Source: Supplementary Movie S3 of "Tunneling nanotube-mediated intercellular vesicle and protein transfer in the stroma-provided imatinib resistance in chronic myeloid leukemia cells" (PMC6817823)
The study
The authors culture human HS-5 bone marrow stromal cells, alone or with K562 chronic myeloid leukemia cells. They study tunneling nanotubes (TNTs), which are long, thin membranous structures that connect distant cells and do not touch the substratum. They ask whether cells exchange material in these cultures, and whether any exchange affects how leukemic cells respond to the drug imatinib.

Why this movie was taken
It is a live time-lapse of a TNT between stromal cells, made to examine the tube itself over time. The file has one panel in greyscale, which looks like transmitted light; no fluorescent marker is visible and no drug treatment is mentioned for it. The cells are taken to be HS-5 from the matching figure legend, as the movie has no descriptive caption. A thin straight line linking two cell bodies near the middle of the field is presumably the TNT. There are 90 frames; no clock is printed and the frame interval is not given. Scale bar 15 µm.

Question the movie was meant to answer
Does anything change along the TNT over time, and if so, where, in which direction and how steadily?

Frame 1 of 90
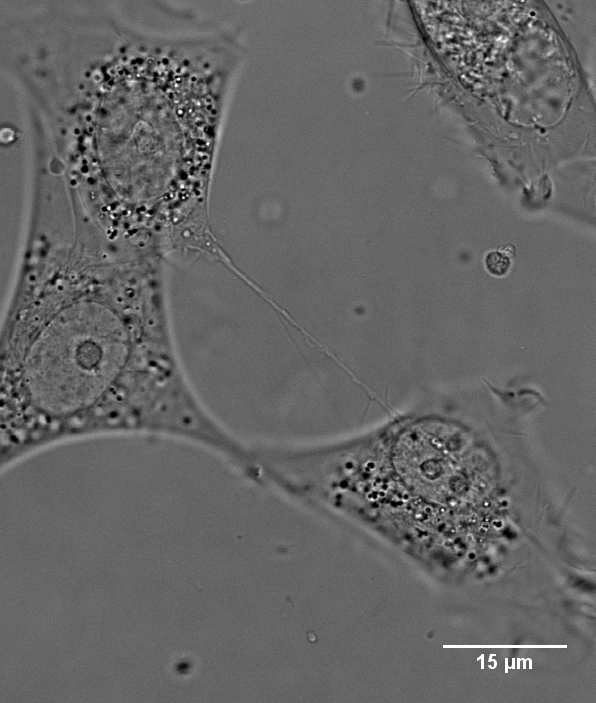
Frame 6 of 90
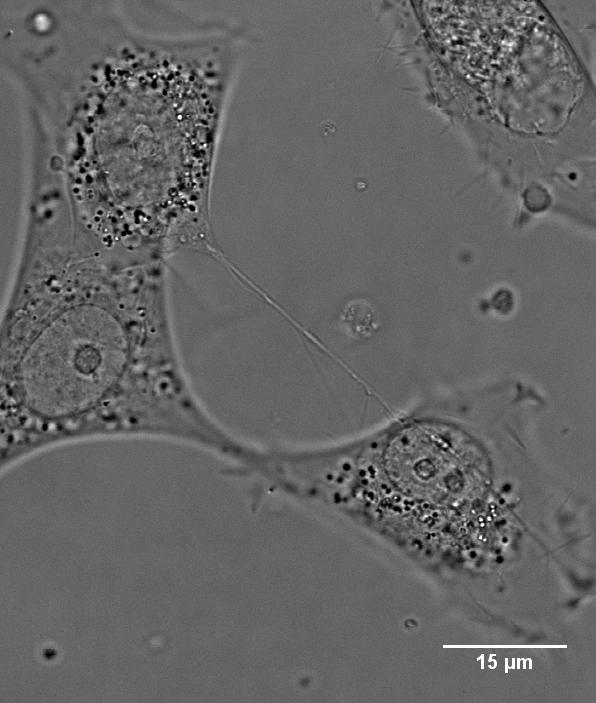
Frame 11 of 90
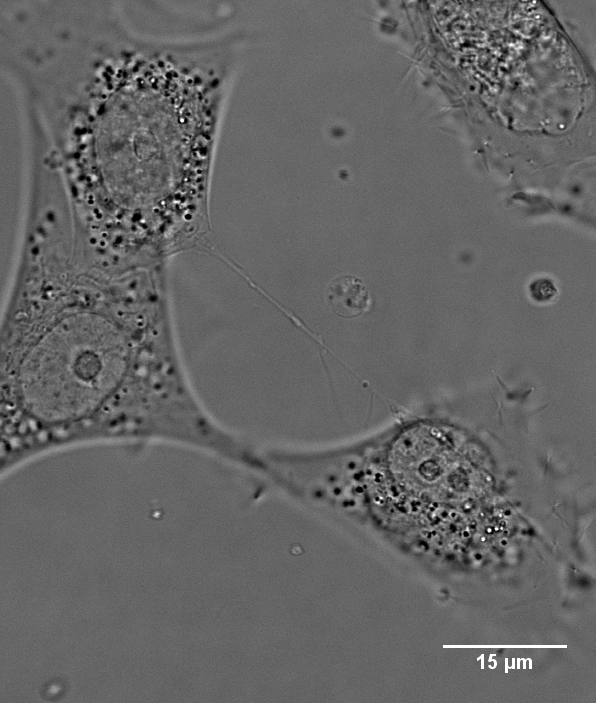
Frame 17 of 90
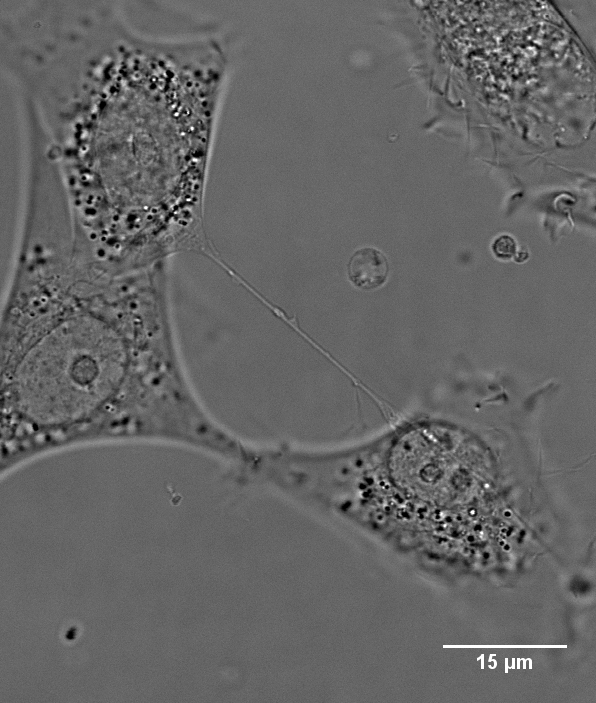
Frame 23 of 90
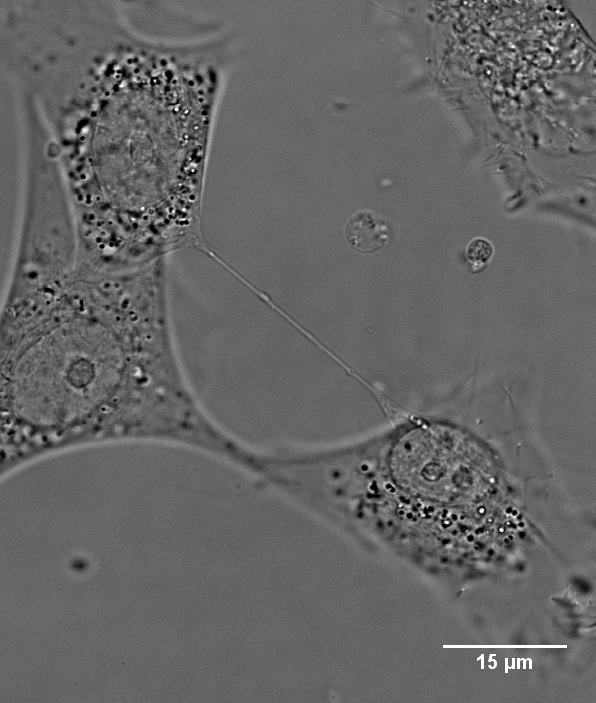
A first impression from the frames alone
The lower cell's nucleus turns by roughly 20 degrees while the tube is active, and the tube's crossing point does not turn with it. Seen: in frame 1 the right-hand large nucleolus lies clearly lower than the left one. By about frames 47-63 the two are level. The small dark nucleolus-like spot on the tube side and the dark patch at the top of the nucleus shift around the large nucleoli in the same counterclockwise sense. Agreement among several marks favours in-plane rotation over one nucleolus moving, at least to about frame 47. Meanwhile the place where the tube meets the nuclear outline moves the other way, from the upper-left edge toward the top. The notes do not mention rotation. Inference: the nucleus-facing cytoskeleton may be sheared, with its tube-side surface carried in the same general direction as the granule row. The opposite shift of the crossing point suggests the tube is not fixed to the nuclear surface. Ordinary spontaneous nuclear rotation, known in cultured cells, is the main alternative.

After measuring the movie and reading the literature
A nucleus beside a nanotube turns 35 degrees
In one stromal cell the nucleus really turns about 35 degrees as one piece beside a nanotube, but its two measurable neighbours turn too and the turning does not track the traffic toward the tube, so ordinary nuclear turning is the likeliest explanation, though its cause was not tested.

Untested first: nothing was cut, labelled or drugged, the movie has no clock, and no cell is proven tube-free. The cause of the turn is therefore inference.

Seen, in 1 of 1 lower nucleus: four internal marks rotate together counterclockwise, 16° by frame 23, 25° by frame 47, 31° by frame 64 and 36° by the end, with 1-2 pixel residuals. Texture registration agrees, as does direct comparison of frame pairs using the whole nucleus or either half. One wandering nucleolus or camera rotation cannot explain this; debris stays still and neighbours turn oppositely. Slight tilt may contribute in the last frames.

Also seen: the tube's crossing point shifts clockwise, from about 122° to 100°. The tube line moves from over the nucleus to its edge, its distance from the nuclear centre growing from about 1-16 to 38-45 pixels, although the early fits are faint. Its base is rebuilt when granules enter around frames 24-31. So the tube does not stay at one point on the turning nucleus. This supports that half of the first reader's interpretation, but requires only sideways separation.

The shear half is not supported. The granule row lies on the right side and moves in the right direction, in one event. But its speed does not predict rotation (Spearman -0.13 overlapping, -0.14 over seven separate windows; relative to the nucleus -0.75). Rotation stalls when the row is fastest, and a 12° turn occurs in frames 40-56 after the row has gone. With only 23 frames the test is weak, so shear is unlikely rather than excluded.

Two of two other measured nuclei also turn. The left one, with no visible link to this tube, turns 15° clockwise by frame 23 and then returns; both halves agree. The upper one turns about 10° by frame 23; its later angle is unreliable and I do not use it. These cells touch, so they are not independent controls. Against my reading, two edge granules do not follow the nucleus after frame 47, so rotation of the surrounding cytoplasm is unproven.

The paper uses this movie for bulges only; Fig. 3a shows the nucleus without comment, and Figs 1 and 2 show other experiments. The nearest paper opened, PMC12387757, describes nuclear rotation in Caco-2 cells and cites it in fibroblasts. What remains new is one example in a nanotube-bearing stromal cell. Ordinary nuclear rotation is likeliest, about 75%.

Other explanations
1. Granule traffic or the tube-linked fibre shears the nucleus (about 12%). For: 1 of 1 row moves on the side and in the direction that would turn the nucleus CCW, and both move in f1-20. Against: no positive speed-rotation relation; rotation is about zero or slightly reversed in f20-23 when the row is fastest (2.67 px/frame); it resumes in f40-56 without the row. Low power: 23 frames, one event.
2. Pull by the tube on the cell turns the nucleus (about 10%). Not excluded: a bead stays on the tube from about f26 to f90 and tension is unmeasured. Against: a similar turn over f1-23 in the left nucleus, which has no visible link to this tube.
3. Tilt, focus change or independent nucleolar movement (about 2%). Poor fit to f64 because four marks and two half-nucleus registrations agree; may add to the last frames.
4. Stage or camera rotation (below 1%). Rejected by opposite turns and still debris.

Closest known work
Nearest opened: PMC12387757 (passages): nuclei of isolated Caco-2 cells rotate clockwise at about 50°/h with circulating cytoplasm, attributed to dorsal actomyosin; it cites counterclockwise nuclear rotation in human foreskin fibroblasts and rotation in zebrafish melanophores. Same: in-plane nuclear rotation measured from texture. Differs: persistent, one-handed, isolated epithelial cells, with cytoplasmic flow shown; here halting, partly reversing, of differing sense in touching HS-5 cells, with cytoplasmic flow unproven. What is left as new: only that it happens in a cell bearing a TNT, n = 1.
PMC6237597 (passages): nuclear rotation in Caco-2 monolayers; no nanotube.
PMC6373915 (abstract only): nuclear orientation changes in mouse fibroblasts.
Searches joining nanotube with nuclear rotation returned no matching paper. Older nuclear-rotation papers recalled from memory were not retrieved.

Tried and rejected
Forward tracking of the top patch from f1 was lost near the granule row (score 0.61 at f4); replaced by a check. The automatic nuclear outline leaked into granules in f12-64, so its axis angles were not used. Annular correlation failed its interior control (20.8° against 34.2°). Granules gr1 and gr2 do not follow the nucleus after f47, so my earlier claim of co-rotating cytoplasm is withdrawn. The upper nucleus after about f40 is not reliable: direct f40-62 registration gives -8, +25 and +5° for whole, upper and lower parts with scores of 0.39-0.50, so its -19.5° total is withdrawn. First debris search was misplaced, corrected in a check. The top-right nucleus leaves the field and was not measured.

